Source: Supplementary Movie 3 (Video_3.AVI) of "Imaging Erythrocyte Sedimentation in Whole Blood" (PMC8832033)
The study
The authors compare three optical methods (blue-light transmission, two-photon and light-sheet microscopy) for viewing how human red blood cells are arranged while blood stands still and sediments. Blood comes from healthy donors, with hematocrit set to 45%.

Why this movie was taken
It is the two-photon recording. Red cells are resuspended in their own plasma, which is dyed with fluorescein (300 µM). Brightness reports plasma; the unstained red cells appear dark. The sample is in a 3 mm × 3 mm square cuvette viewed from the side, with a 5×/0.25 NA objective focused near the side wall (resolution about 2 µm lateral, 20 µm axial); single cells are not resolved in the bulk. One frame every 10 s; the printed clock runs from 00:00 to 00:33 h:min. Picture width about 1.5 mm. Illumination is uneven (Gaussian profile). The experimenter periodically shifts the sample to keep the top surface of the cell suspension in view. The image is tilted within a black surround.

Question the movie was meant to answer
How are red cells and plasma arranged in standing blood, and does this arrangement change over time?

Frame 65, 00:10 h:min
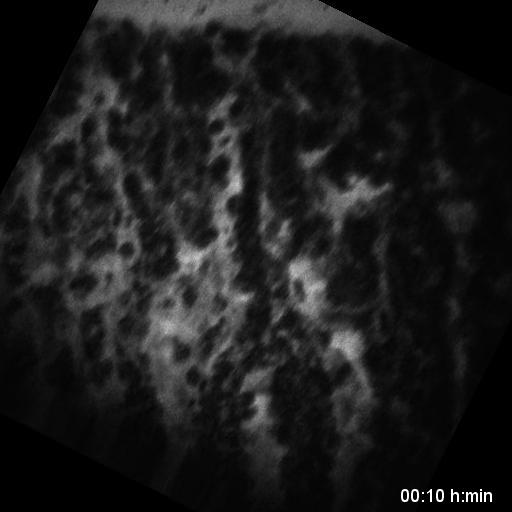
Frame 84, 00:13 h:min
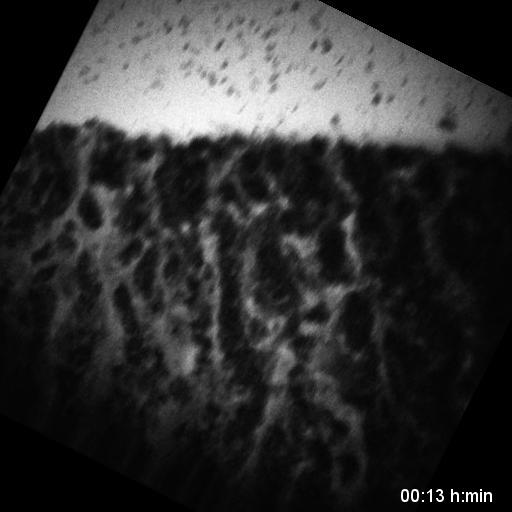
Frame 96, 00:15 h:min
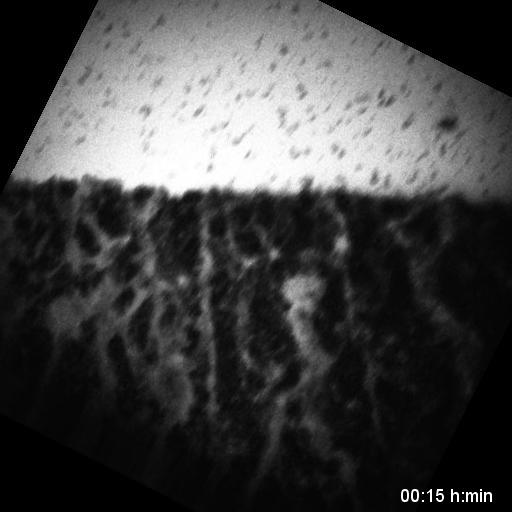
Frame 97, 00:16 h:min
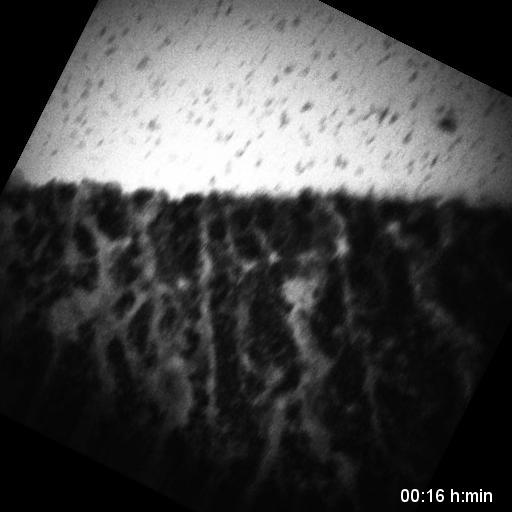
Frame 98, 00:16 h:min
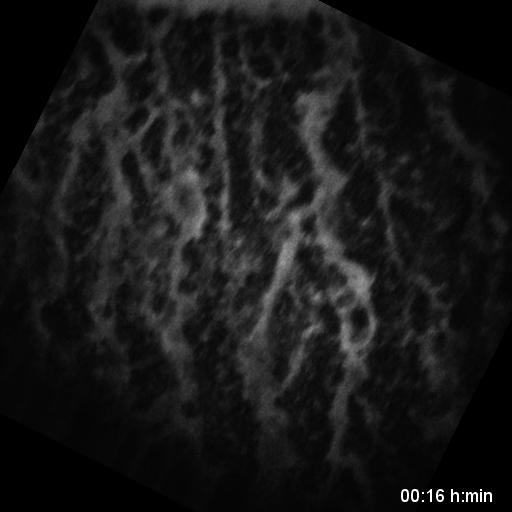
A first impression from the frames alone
The network slips suddenly in one ten-second interval. Seen in the earlier tracking: the whole visible layer drops about 27 µm in one interval, against 12 µm before and 9-10 µm after. The wall-stuck clump stays fixed and falling specks keep their usual pace. Inference: a wall hold or deeper support failed, so settling has stick-slip character. Soon after it, small clumps vanish from between pockets and these fuse into the broad stem, so the slip may help set the final channel plan. A smooth sedimentation curve would hide this.

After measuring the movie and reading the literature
One sudden drop in settling blood network
While red cells settled as a connected network, the whole visible part once dropped about two and a half times its usual distance in one ten-second step, while loose cells above kept their normal pace; this happened once in one sample and its cause is unknown.

What cannot be tested comes first: there is no vibration record, no view of the bulk and no second sample, so the cause of this event is open.

Red cells in standing blood stick together into a gel that sinks and squeezes plasma upward. The question was whether this gel once slipped suddenly.

The drop is real. Between frames 88 and 89 the visible network moved 9.0 px, about 26 µm, after steps near 3.6-4.0 px and before steps near 2.8-3.3 px. Separate tracking of the upper surface gave 10.1 px. It is the only one of 196 usable intervals above twice the local median.

The movie carries its own controls. Loose cells falling in the plasma kept their previous pace: 9 of 13 predictions match at 1.0 times and at most one at 2-3 times. So no frame was lost. The specks, and a clump that had peeled out of the gel and stayed put, did not share the extra movement. So the cuvette did not shift. Brightness and sharpness do not step.

During the drop the sides of the field drew together by about half a percent, the largest such change among 27 intervals. A first fit also suggested vertical shortening, but a robust fit did not, so I do not claim it. Afterwards the upper left slowed and recovered within about 30 s; about a third of the extra drop was repaid.

The first reader's explanation is partly supported. A hold or support giving way is the likeliest cause, and the clump shows that cells can be held near this wall. But 'stick-slip' goes too far: there is one event and no slowing before it. Wall release and failure below the picture cannot be separated. A knock falling between two scans cannot be excluded. The link to the broad plasma stem is only timing; those pockets were already changing before the drop.

It does not recur: 0 of 113 steps in the light-sheet movie and 0 of about 208 in the thin-cell movie, which would miss about a quarter of such jumps. Geometry and walls differ.

The source paper neither mentions nor plots it; its sedimentation curves are smooth at a scale that would hide 16 µm. Collapse of settling red-cell networks is already discussed from electrical work, and wall detachment is known in synthetic gels. What is left is one well-measured imaged event of a known kind. Fast recording of many samples with a vibration sensor would decide whether it is spontaneous.

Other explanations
1. Knock or touch that made the gel yield, about 35%. For: the sample is shifted by hand and one frame takes about 4 s of each 10 s, so a brief shake could fall between scans. Against: clump, specks, brightness and focus show no lasting change. Not excluded.
2. Stage shift or image drift, <2%: would move specks and clump equally; it does not.
3. Missing or late frame, <2%: specks would move about 2.5x; they move 1.0x.
4. Focus or magnification change, about 3%: no equal vertical strain, sharpness unchanged, and it cannot drop the front while sparing specks and clump.
5. Ordinary fluctuation of settling speed, about 10%. For: frames 34-50 are irregular. Against: 1 of 136 intervals after frame 66 passes 2x.
6. Near-wall layer catching up with a bulk that never jumped: a form of the best explanation; not separable, since only the near-wall plane is seen.

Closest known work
Nearest opened: PMC4457804. It discusses Pribush et al. 2010 (formation, fragmentation, channeling and 'global collapse of settling erythrocyte network') and states that its own conductivity curve is smooth, with no reflection of such collapse. Same: failure of a settling red-cell network. Differs: electrical and macroscopic. The Pribush papers themselves could not be read. Left as new: one directly imaged 16 µm drop with specks and a stuck clump as internal controls.
- PMC8832033 (opened; source): same movie, no discrete drop reported.
- PMC8067274 (opened): blood as a gel with delayed collapse; no discrete steps in the passages read.
- PMC10355138 (opened): synthetic gel detaches from its capillary wall during shrinkage; not blood, no single slip in the passages read.
- PMC7858602 (abstract only): stick-slip in granular material.

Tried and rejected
- Missed frame: rejected by speck pace.
- Stage shift: rejected by clump and specks.
- Vertical compaction during the slip: seen in a check, not reproduced by the robust fit; dropped.
- Two-frame speck histograms gave no clear peak; replaced by the three-frame test, which peaks at or near 1.0x in every interval.
- Earlier slips: 20->21 and 25->26 stand out in correlation but not in front tracking (8.9 and 7.3 px), and the network is reshaping there.
- Slip causing the broad stem: pockets merge over frames 90-96 but are already changing in 86-88. Timing only.
- Stick phase before the slip: none.

